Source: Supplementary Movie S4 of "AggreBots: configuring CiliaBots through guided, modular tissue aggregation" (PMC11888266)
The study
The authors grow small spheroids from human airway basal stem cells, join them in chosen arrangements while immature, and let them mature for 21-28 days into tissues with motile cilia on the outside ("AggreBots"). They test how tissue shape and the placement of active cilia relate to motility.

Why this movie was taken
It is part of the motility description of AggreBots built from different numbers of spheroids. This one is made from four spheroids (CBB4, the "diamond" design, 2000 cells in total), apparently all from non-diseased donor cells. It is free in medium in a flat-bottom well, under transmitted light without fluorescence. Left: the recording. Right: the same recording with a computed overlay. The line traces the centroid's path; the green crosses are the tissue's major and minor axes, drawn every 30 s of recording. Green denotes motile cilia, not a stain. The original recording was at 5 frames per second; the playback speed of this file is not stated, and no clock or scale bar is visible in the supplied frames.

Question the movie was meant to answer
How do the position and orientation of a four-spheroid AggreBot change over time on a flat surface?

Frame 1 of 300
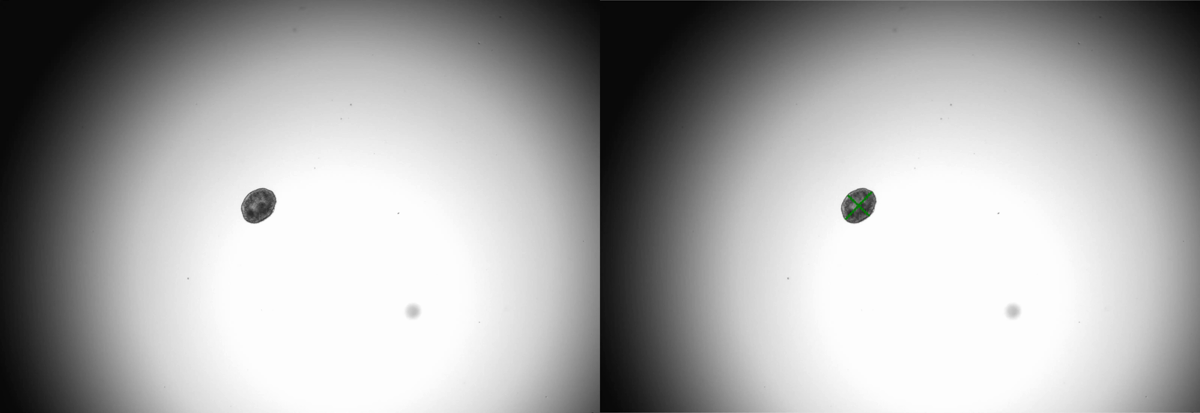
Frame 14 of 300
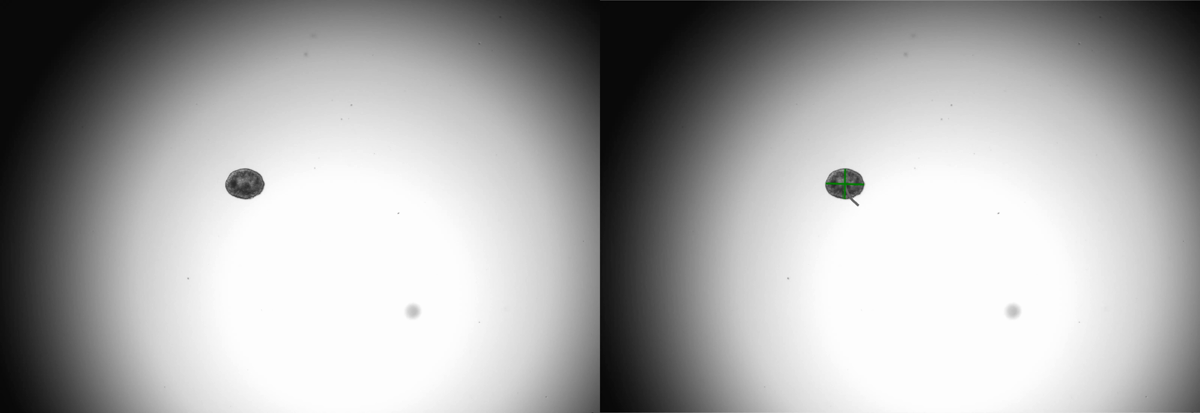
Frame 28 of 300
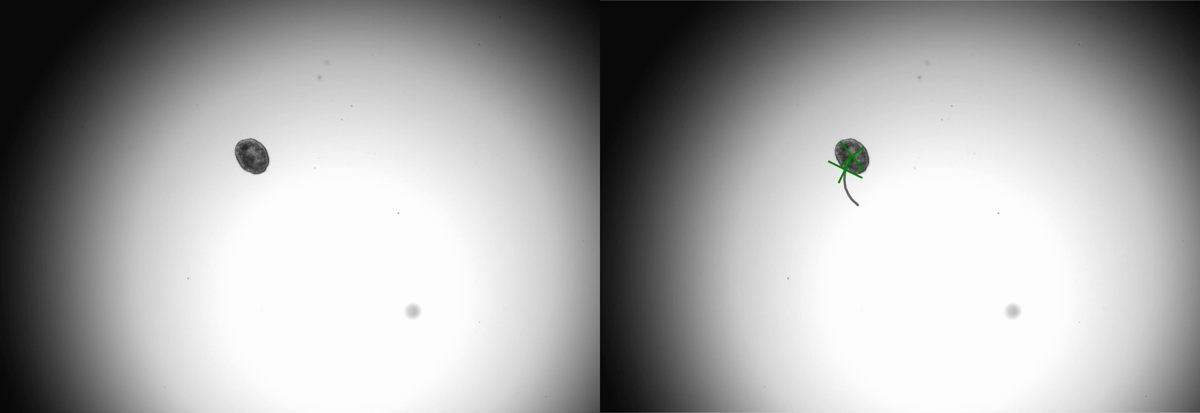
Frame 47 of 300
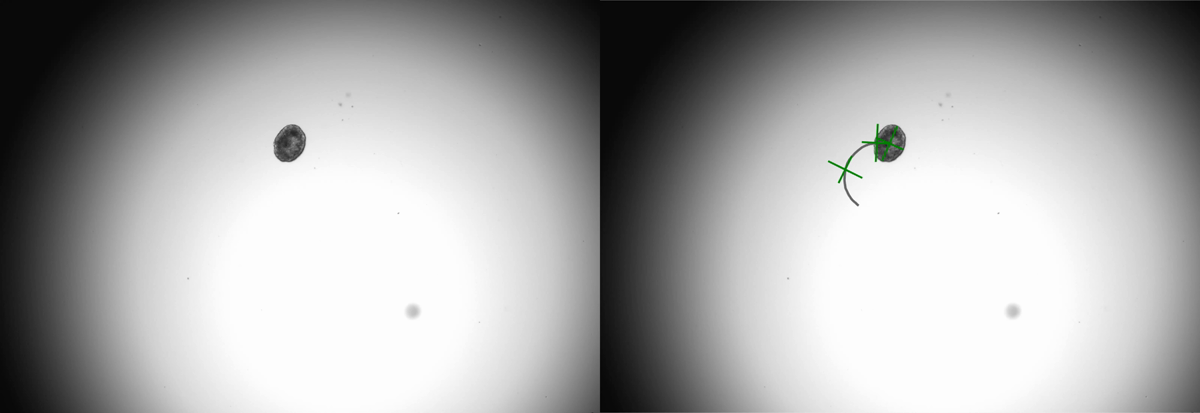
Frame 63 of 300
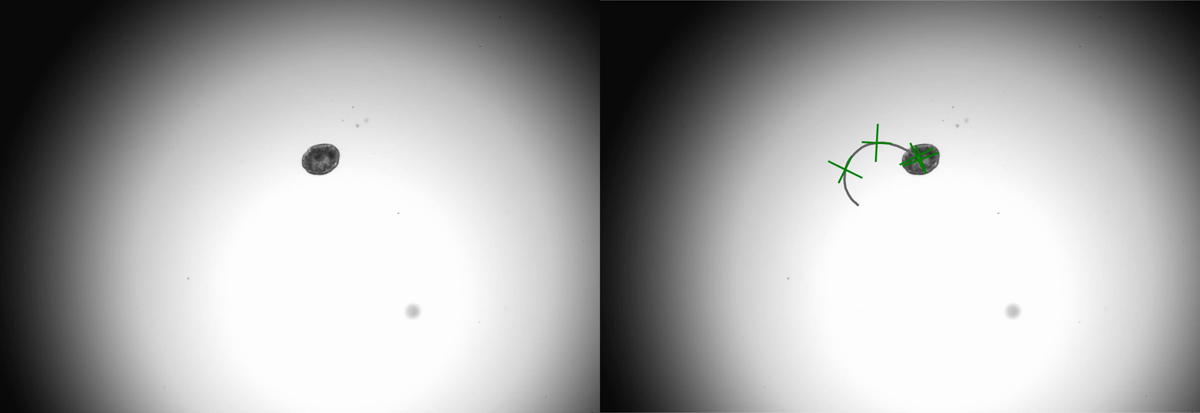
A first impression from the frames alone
The loop may migrate sideways to a spatial gradient instead of along a push. Seen: travel is fastest on one side of the loop and slowest on the opposite side, and the loop shifts roughly along the heading of the fast side. The notes read this as a small constant push. On a loop, however, heading and position are locked, so the same data fit faster swimming in one region. Established physics: a circling body whose speed or turning varies in space drifts at right angles to the gradient. Inference: a gradient in floor drag, clearance, temperature or ciliary activity could move the tissue with no net push. A push predicts a drift about equal to the amplitude of the speed variation. A pure speed gradient with constant turning predicts about half of it. My rough values (amplitude about 10% and drift about 8% of mean speed) lie nearer the push but do not decide it.

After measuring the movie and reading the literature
Drifting ciliated loop: slip argues against speed gradient
A small ciliated human tissue swims in circles that creep across the dish; in this recording it also slips sideways off its own heading by about as much as its speed varies, which a region of faster swimming alone cannot produce but a weak outside nudge can.

The tests that would settle this (moving the same tissue, rotating or tilting the dish) cannot be made from these files, and no cause was tested.

The four-spheroid tissue swims clockwise on screen, makes 2.6 turns, and its loop creeps right and then up-right. The reader was right that it swims faster on one side and that the loop moves roughly along that heading. Heading-locked speed varies by 7% of the mean and drift is 9-11%.

The alternative offered was faster swimming in one region, with no push. The card's own test, drift size against speed variation, fails because turning slows through the movie and supplies about 29-41% of the drift. A better test uses the visible body. If the tissue only swims faster in one place, it should keep travelling along the same body direction. If something pushes it, it should also slip sideways, by as much as its speed changes.

It slips. Sideways motion alone implies a push of (0.146,-0.044) px/frame; speed alone implies (0.128,-0.062). Two tracking methods agree. Simulated pushed swimmers give sideways-to-speed ratios of 0.48-1.74, gradient swimmers -0.48 to 0.53; this movie gives 1.06. The slip has the right sign in 4 of 4 usable movies but is strong in only 2 (this one and S2); S12 is borderline and S14 not significant. Push beats a pure speed gradient in cross-validation in 4 of 4.

Several results cut the other way. Speed alone slightly favours the gradient in 3 of 4 movies. A fuller map, in which slip direction also depends on place, has slightly lower BIC than push in 3 of 4, and push plus gradient is better in S14. In late S12 the drift nearly vanishes and in late S14 it opposes the fitted push in y, because turning dominates. So the pure speed-gradient reading is not supported, a mixed or fuller gradient stays open, and a push alone does not predict drift everywhere. S3 could not be tracked in angle; the immotile UniBot did not move but may be stuck.

What would push is unknown. Suspended debris travels as fast as the tissue, but across the fitted push; S12 has a fitted push with no fast debris tracked. Two brief disturbances over overlapping floor may be contacts; excluding them leaves the comparison unchanged.

The paper reports a 'progressing spiral' and plots paths, but I found no test of why loops drift. A constant velocity added to circling is ordinary physics. The practical point is narrow: in these recordings, a few per cent of the motion may belong to the dish, not the design.

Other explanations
1. Pure position-dependent speed (the card's main reading): about 5%. For: fits the along-heading speed as well or slightly better in 3 of 4 movies. Against: cannot make sideways slip; worse BIC and cross-validation in 4 of 4.

2. Position-dependent speed plus position-dependent slip angle, or push plus gradient: about 25%. For: the first has lower BIC than push in 3 of 4 movies and in main when no time trend is allowed; the mixture wins clearly in S14. Against: two extra parameters that can imitate a push over so few turns; push is better in main with a time trend. Not excluded.

3. Time- or position-dependent turning as an extra drift source (not exclusive): about 60%. The turning part is about 29-41% of main drift and dominates late S14 and S12. Whether turn rate follows heading or position is inseparable in main (R2 0.41 vs 0.39).

4. Local floor contact or debris giving the two transients: about 50%, for those transients only. A floor particle near (344,122) is covered and reappears near (349,122). Excluding these frames keeps push ahead of pure speed gradient (CV 0.1345 vs 0.1558).

5. Advection by the visible stream as sole cause: about 10%. Flow exists, but the direction is wrong in main and no fast debris was tracked in S12.

6. Tracking or shading artefact: under 5% in main (slip about 4 degrees, method difference about 1 degree). More possible in S12, where the two angle methods disagree.

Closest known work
Nearest opened: PMC11888266 (source) and PMC12467051 (published version; passages only). Same tissues and same 'progressing spiral'; the latter adds linear tendency. Neither, in the passages read, tests why the loop moves. Left as new: the measured sideways slip and the push-versus-speed-gradient test, in 4 recordings.
PMC10811512 Anthrobots (passages opened): ciliated human airway spheroids with persistent circular motion (92.1% persistence) in 30-s classes; no loop-drift mechanism in the passages read.
Listed in searches, not opened: PMC6668461 (E. coli surface rheotaxis under shear; imposed flow, different organism), PMC12423645 (theory of chiral microswimmers in shear), PMC7093112 (sperm chemotaxis driven by gradient slope; a sensed response).
Circling plus a constant velocity gives a trochoid: established kinematics. My search for a gravitaxis circle-swimmer paper did not find it.

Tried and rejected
Drift-to-amplitude ratio (the card's discriminator): spoiled by non-uniform turning, about 29-41% of the drift. Speed channel alone: cannot decide. Apparent area as a height proxy: varies under 2%, not usable. S3: angle tracking failed (correlation down to 0.63, turn counts disagree), discarded. S12 mask angle: disagrees with registration, registration used. First PCD segmentation captured background; redone locally. That body's stillness does not exclude a push, because it may be stuck to the floor. Visible debris stream as direct cause: direction mismatch in main. My first draft mislabelled Movie S12 (media-13) as S13; corrected here.

